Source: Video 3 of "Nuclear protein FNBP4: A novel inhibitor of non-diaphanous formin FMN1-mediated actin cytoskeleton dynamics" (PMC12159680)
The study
The authors purify fragments of FMN1, an actin-binding protein of the formin family, and of FNBP4, mix them with actin in vitro, and test whether and how FNBP4 affects what FMN1 does to actin.

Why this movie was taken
It is one of a set of TIRF microscopy movies comparing actin alone with actin plus different FMN1 and FNBP4 fragments. There are no cells. Here rabbit muscle actin monomers (2 µM before dilution for imaging) were mixed with 50 nM of the mouse FMN1 FH2 fragment (amino acids 983-1466, without the FH1 domain); no FNBP4 is present. Rhodamine-phalloidin, which labels filamentous actin, gives the white signal on black. The flow chamber has a poly-L-lysine-coated coverslip. Single panel, labelled "+ FH2 FMN1". One image every 10 s for 10 min (61 images); the printed clock runs from 00:00 to 10:00 (min:s). Scale bar 10 µm.

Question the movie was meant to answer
How do the number and length of actin filaments in the field behave over 10 min when the FH2 fragment of FMN1 is present?

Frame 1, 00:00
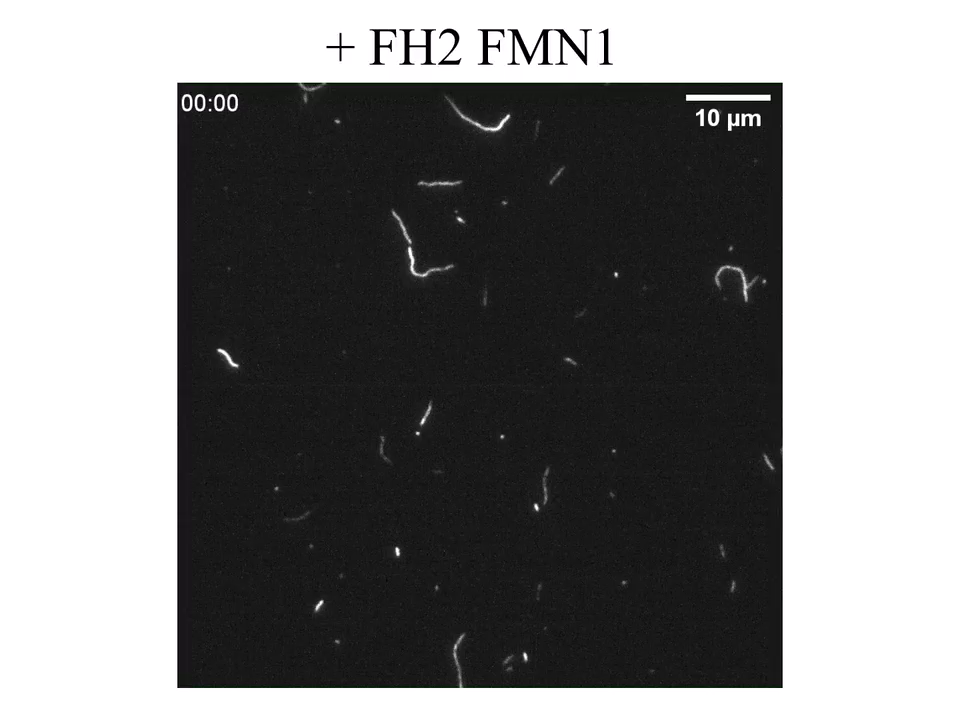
The system is a reconstituted actin reaction with two proteins: muscle actin monomers and the FH2 domain of FMN1. Actin alone polymerizes slowly at first because dimers and trimers fall apart. In other formins, a ring-shaped FH2 dimer stabilizes these nuclei, then stays on the fast-growing barbed end as subunits add, often slowing elongation. This fragment lacks FH1, the region that delivers profilin-bound actin, so it should show what FH2 does on its own, and with no FNBP4 present it serves as a reference for the mixtures containing it. The movie asks whether filaments become more numerous, longer, or both.

Polymerization has already begun by clock zero: rhodamine-phalloidin marks roughly two dozen filaments, most only a few micrometres long and a few approaching 10 µm, along with puncta that are probably very short filaments or small aggregates. The bent pair near the upper centre, separated by a small gap, could be one broken filament or two lying end to end. Brighter pieces may be bundled or overlapping, and fainter ones may be held less closely to the polylysine surface. FH2 is unlabelled, so this frame cannot separate formin-made filaments from spontaneous ones. Phalloidin also stabilizes filaments, which should limit disassembly.

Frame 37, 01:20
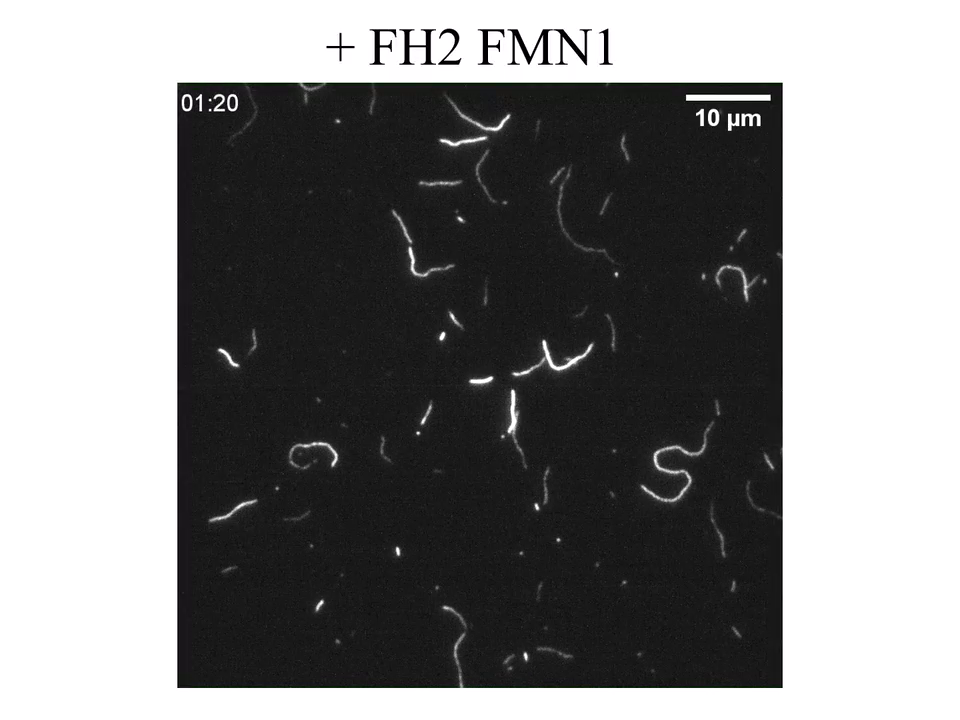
Filaments are accumulating at the surface mainly because ones already formed in solution are settling onto the polylysine, not because those in view are growing. The number visible roughly doubles in 80 s, but newcomers arrive micrometres long: the faint curved filament in the upper right, about 15 µm, is absent at 01:00 and already down along almost its whole length by 01:10. The S-shaped filament shows only its lower arc, about 7 µm, at 00:20 and its full contour of about 23 µm by 00:30. That gain of roughly 15 µm in 10 s is more than twenty times faster than known barbed-end growth in 2 µM actin, so the filament was probably pulled down along its length.

Filaments already attached, including the bent pair and the straight one above it, keep their length. Their ends may be slowed by FH2, starved of monomer after dilution, or hindered by phalloidin or the surface; this movie alone cannot tell. The rising count therefore reports capture and cannot be read directly as FH2 nucleation. Bright new pieces near the centre may be bundles or overlaps.

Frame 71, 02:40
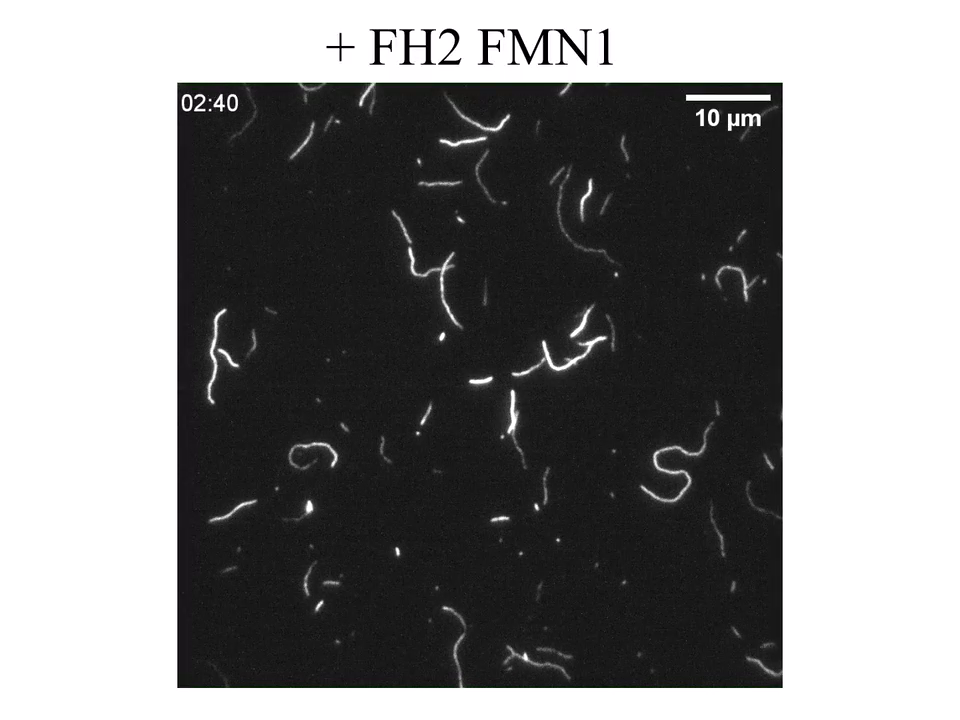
Capture from solution still accounts for the gains, and the filament beside the right end of the bent pair shows how it works. At 01:20 only about 2 µm of its lower end was held. By 01:30 the whole curved contour of 9-10 µm is down, roughly ten times faster than barbed ends are known to grow in 2 µM actin. The long filament at the far left attaches the same way, lower half at 02:10 and upper half by 02:20. One end probably sticks to the polylysine and the rest zips down.

More than a dozen pieces join over 80 s, perhaps fewer than in the previous interval, and none clearly detaches. The S-shaped and 15 µm filaments neither lengthen nor shorten measurably, so turnover on the surface is very low.

The isolated bright filament in the upper right is bright on arrival at 01:30, so crossing on the glass did not create it. It may be a bundle made in solution, or simply lie closer to the surface; FH2 involvement is untested here.

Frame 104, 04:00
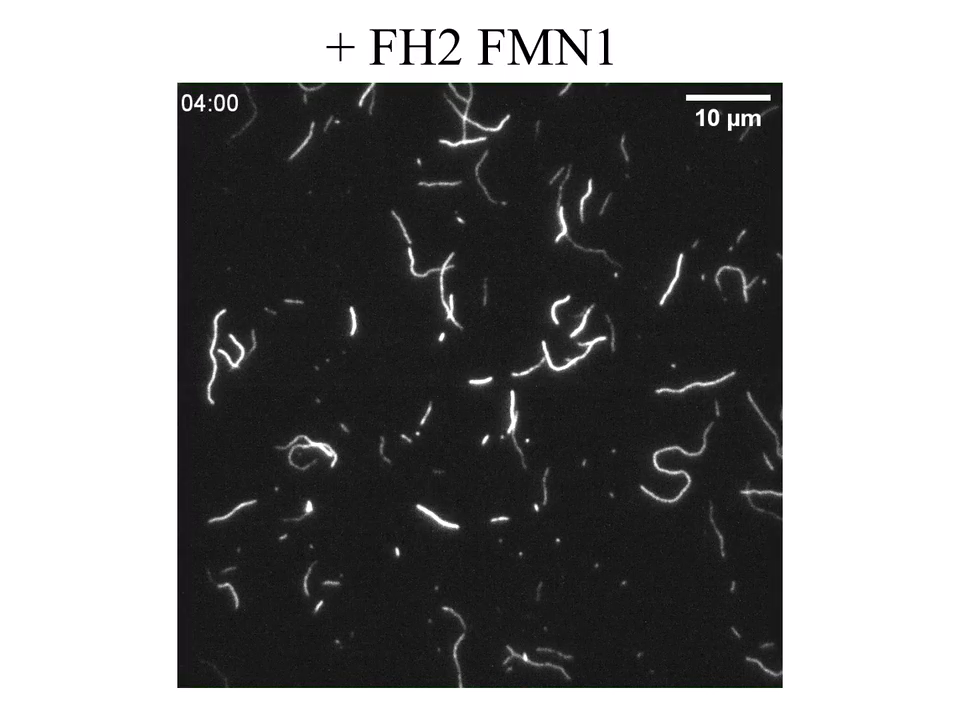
Filaments keep settling from solution, with roughly fifteen more pieces held on the polylysine. At least six appear in the last 20 s, including the 9-10 µm filament above the S-shaped one, so the pool of preformed filaments is not exhausted. The bright curved piece near the central cluster is about 2 µm at 03:00, nearly 4 µm at 03:10, then unchanged to 04:00. A rapid gain followed by a halt fits the remainder zipping down, not steady barbed-end growth.

Several newcomers now lie across or against attached filaments: on the hooked filament at left, the lower end of the filament beside the bent pair, and the middle of the 15 µm filament. Chance overlap on a filling surface could explain this. FH2 domains of some other formins bundle actin, but the unlabelled FH2 here leaves that open. Several isolated arrivals are also bright, so bundles formed in solution remain possible. Older filaments keep their lengths: count rises through capture, with no measurable elongation.

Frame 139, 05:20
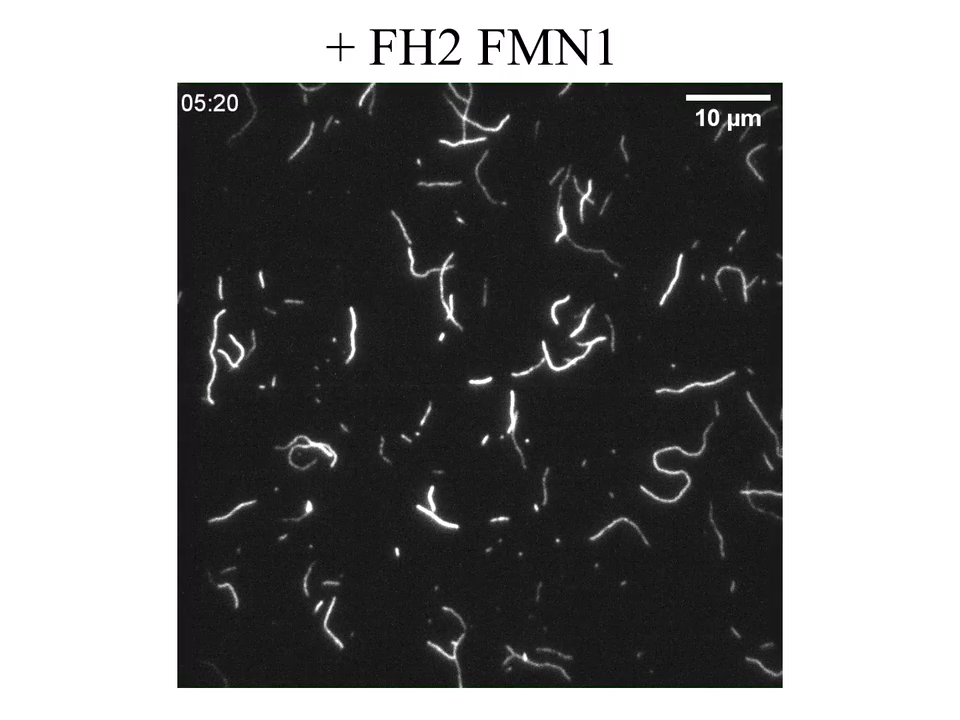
Preformed filaments are still being captured from solution, with about a dozen new pieces held over these 80 s and no clear loss. The isolated bright filament left of centre goes from about 3 to about 7 µm between 04:00 and 04:10, then stops. Barbed-end growth in 2 µM actin would be expected to add only about 0.6 µm in that time, so the rest of an existing filament probably zipped down. The arched filament below and left of the S-shaped one also appears within 10 s, already about 8 µm long.

Several arrivals contact attached filaments and look like branches. On the bright filament below centre, a nub at 04:30 becomes a side piece of nearly 3 µm by 04:40, then holds its length. The mixture contains no Arp2/3 complex, so a filament that landed by one end is likelier than a true branch. Chance contact or FH2-mediated attachment could explain it. Older filaments still neither lengthen nor shorten measurably.

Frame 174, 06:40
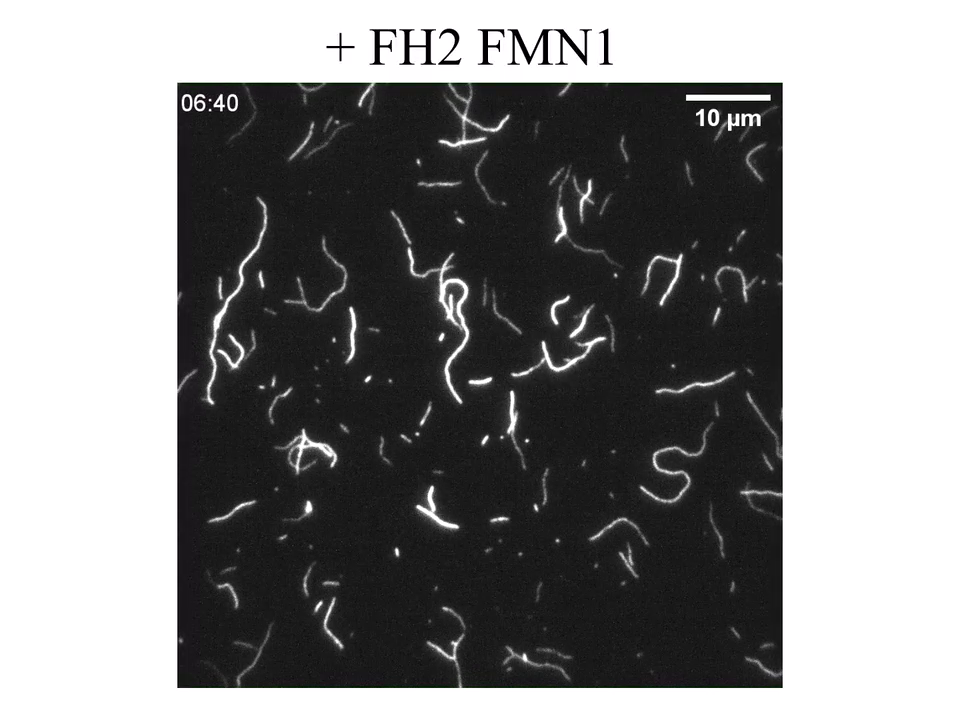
Capture still drives the increase: about fifteen or more pieces are held, most after 05:40, bringing down more filament length than in any interval since the first. The curved filament left of the bent pair comes down in two steps: its upper 6 µm is held alone by 05:50, and by 06:00 an unbroken contour of about 15 µm runs to a 2 µm stub that was already attached. The stub may be the other end of the same filament, held before the middle came down, or a separate filament it landed against. The bright hook beside the bent pair lands by 06:20 and gains a tail of about 10 µm by 06:40. Both gains far exceed known barbed-end growth in 2 µM actin, so these were probably existing filaments zipping down.

At far left, apparent length comes from joining. A 10 µm piece lands by 06:00 and by 06:10 meets the older filament's top, giving a continuous contour of about 26 µm. The junction is bright and thickened, which favours overlap over end-to-end annealing, though annealing is possible. Length measurements here would overstate elongation. FH2 might help hold such contacts, but chance landing suffices. The S-shaped and 15 µm filaments remain unchanged.

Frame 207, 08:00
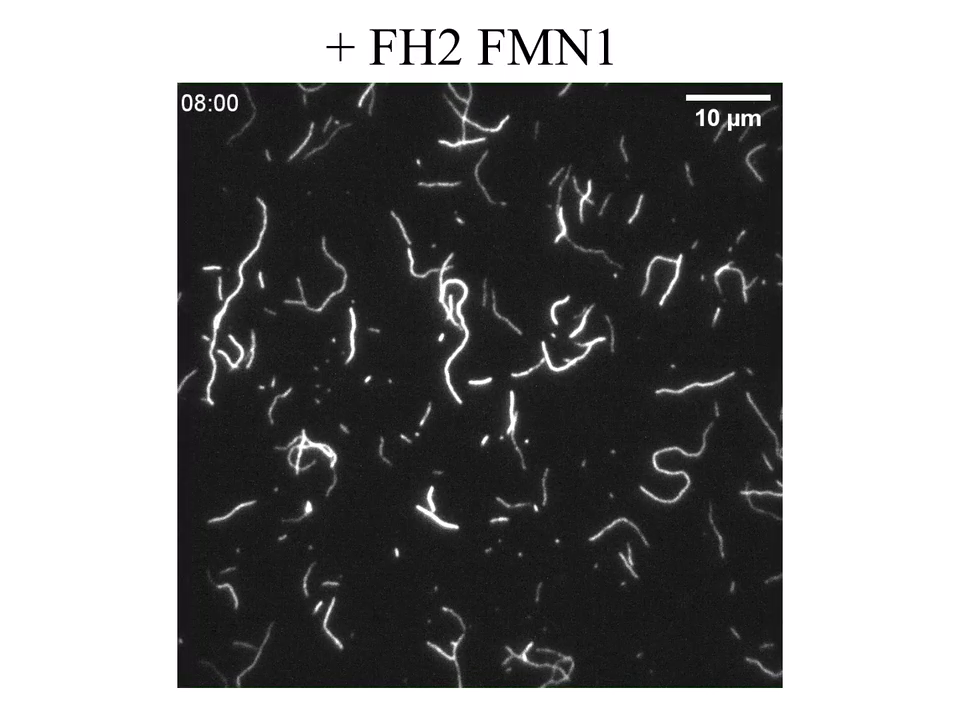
Capture from solution continues but appears slower, with roughly ten new pieces held against about fifteen in the previous interval. Much of the glass is still bare, so lack of space is unlikely to be the cause. The pool of suspended filaments may be thinning, although arrivals have been uneven before and this could be chance.

Most newcomers are only 2-4 µm long, such as the bright piece beside the upper far-left filament at 07:30 and the isolated one at upper right by 07:40. The tangle at lower left gains a faint tail of about 4 µm between 07:30 and 07:40, which then stays unchanged, again too abrupt for barbed-end growth. A loop also joins the cluster near the bottom by 07:30, making it more entangled. These contacts could be chance landings, or filaments FH2 had already linked in solution.

The S-shaped, 15 µm and far-left filaments neither grow, shrink nor detach, so the surface population is stable while its count creeps upward.

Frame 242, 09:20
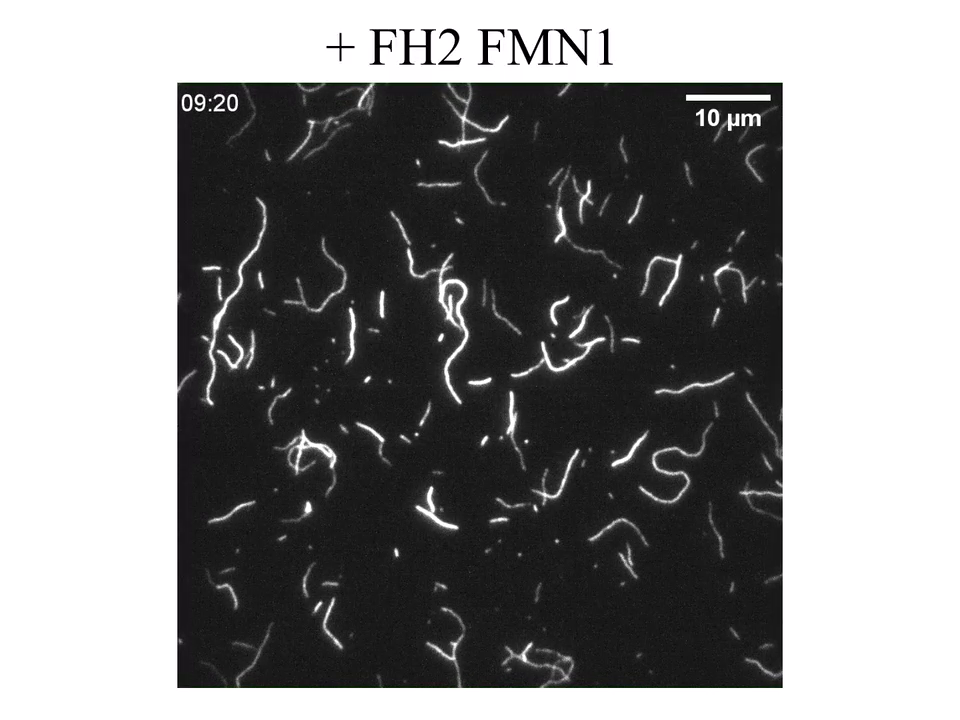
Capture of preformed filaments continues, with perhaps eight or nine new filaments and a few puncta held over these 80 s. That is somewhat fewer than in the previous interval, but several are longer, so the total filament length captured is about the same. Capture thus stays well below its early pace without clearly falling further. With bare glass still available, a thinning pool of suspended filaments remains possible, as do fluctuation or fewer sticky sites on the polylysine.

The bright filament left of the S-shaped one is absent at 08:20, nearly 5 µm by 08:30 and complete at about 6 µm by 08:40, then keeps its length to 09:20. The upright piece left of the bent pair likewise lands by 08:20, about 3 µm long, and stays that size, so neither shows measurable end growth after attachment.

Contacts also make filaments look longer. A faint filament comes down by 08:30 across the separate pieces at upper left and links them into a network, and a curved filament lands by 09:00 where a faint one already lay below centre. Chance overlap is enough to explain this; FH2 crosslinking remains untested. The S-shaped and 15 µm filaments remain unchanged.

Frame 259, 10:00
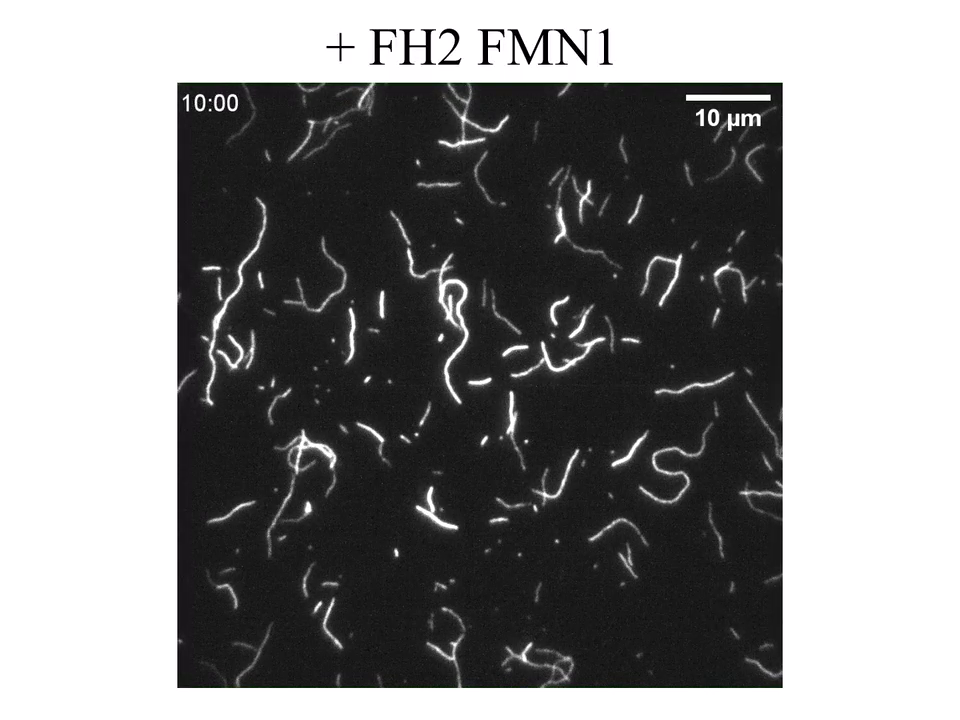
Capture from solution continues to the end, with perhaps four or five new pieces held in 40 s, close to the slow rate of the last interval. A bright piece of about 3 µm lands beside the central cluster by 09:30, and a curved filament of about 5 µm joins the upper right at the same time; both then keep their length. The tangle at lower left gains a tail of about 10 µm between 09:50 and 10:00, more than ten times faster than expected barbed-end growth. It was probably a filament tethered to the tangle, or one landing against it, rather than new polymer.

Over 10 min the number of filaments on the glass rose about threefold and their total length about sixfold, while attached ones such as the S-shaped and 15 µm filaments neither grew nor shrank measurably. Assembly therefore probably occurred mostly before capture. In the paper's actin-alone movie filaments also arrive whole and then stop, but fewer are held: about 35 by 10:00, against nearly 80 here. That fits FH2 raising the amount of preformed polymer, provided capture efficiency and the time before imaging were comparable.

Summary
Actin monomers assemble into filaments that rhodamine-phalloidin labels and polylysine captures. In other formins, FH2 dimers stabilize nuclei and stay on barbed ends; here FH2 is unlabelled, so its position is unknown. Polymerization had begun by 00:00, with roughly two dozen filaments, mostly short, on the glass. The number roughly doubled by 01:20 and reached nearly 80 by 10:00, about threefold, while total length rose about sixfold. Capture was fastest in the first 80 s, then uneven, with a burst at 05:50-06:40 and a low rate afterwards, perhaps because the suspended pool thinned.

Filaments arrived micrometres long or gained length abruptly and then stopped: the S-shaped one gained about 15 µm between 00:20 and 00:30, and the lower-left tangle about 10 µm between 09:50 and 10:00. Both far exceed expected barbed-end growth, so preformed filaments probably zipped down. Attached filaments neither grew, shrank nor detached. Overlaps also created longer contours, including about 26 µm at far left by 06:10. Most assembly therefore probably preceded capture.

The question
The movie answers partly. The number of filaments in the field rises about threefold, fastest early. Individual lengths stay essentially constant after attachment: isolated filaments held by 02:40 changed by a median of about 0.1 µm by 10:00, where barbed-end growth in 2 µM actin would add almost 30 µm. Lengths range from puncta to over 20 µm, and longer contours appear through landing or overlap, not visible end growth.

The paper's other movies make an FH2 effect likely. By the same count, its two formin-free movies (actin alone, and actin with the FNBP4 WW1-WW2 fragment) end with about 26-35 filaments and 190 µm of polymer, whereas the three examined movies with FMN1 fragments, including this one, end with about 50-80 filaments and 550-670 µm. Filaments here are not visibly shorter than in actin alone. More nucleation by FH2 fits, but each condition is a single field, display brightness differs, and the count mixes nucleation with capture and time before imaging. Elongation rate cannot be judged because nothing elongates in view.

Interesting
Attached filaments do not measurably elongate. They also stop in the actin-alone movie, so capping by FH2 is not needed; monomer depletion after dilution, phalloidin or surface binding could explain it. Proteins that tether filament sides are known to change end growth (PMC4375888). I am confident of the arrest, not its cause. Adding labelled monomer, with and without FH2, on sparsely tethered filaments would test it.

Brightness varies widely. Part of this is uneven illumination, since filaments near the field centre are brighter on average here and in actin alone, and rhodamine-phalloidin can label a filament unevenly along its length (PMC12305204). Yet the upper-right arrival at 01:30 is about three times brighter than a filament beside it, so some arrivals may be bundles formed in solution. The spread is similar in actin alone, so FH2 is not required. The bright hook beside the bent pair curves with a radius of only about 1.6 µm, which argues against a stiff, tightly crosslinked bundle there. Electron microscopy, single-filament intensity calibration and low-speed sedimentation with and without FH2 would help.

Filaments repeatedly contact one another, forming branch-like side pieces (below centre, 04:40) and tangles (lower left). Chance landing is likeliest: for the filament density, junctions are no more frequent than in actin alone, although that movie holds few. FH2 linking is a weaker possibility. Comparing contact frequency with simulated random landing, and labelling FH2 to see whether it sits at junctions, would separate them.

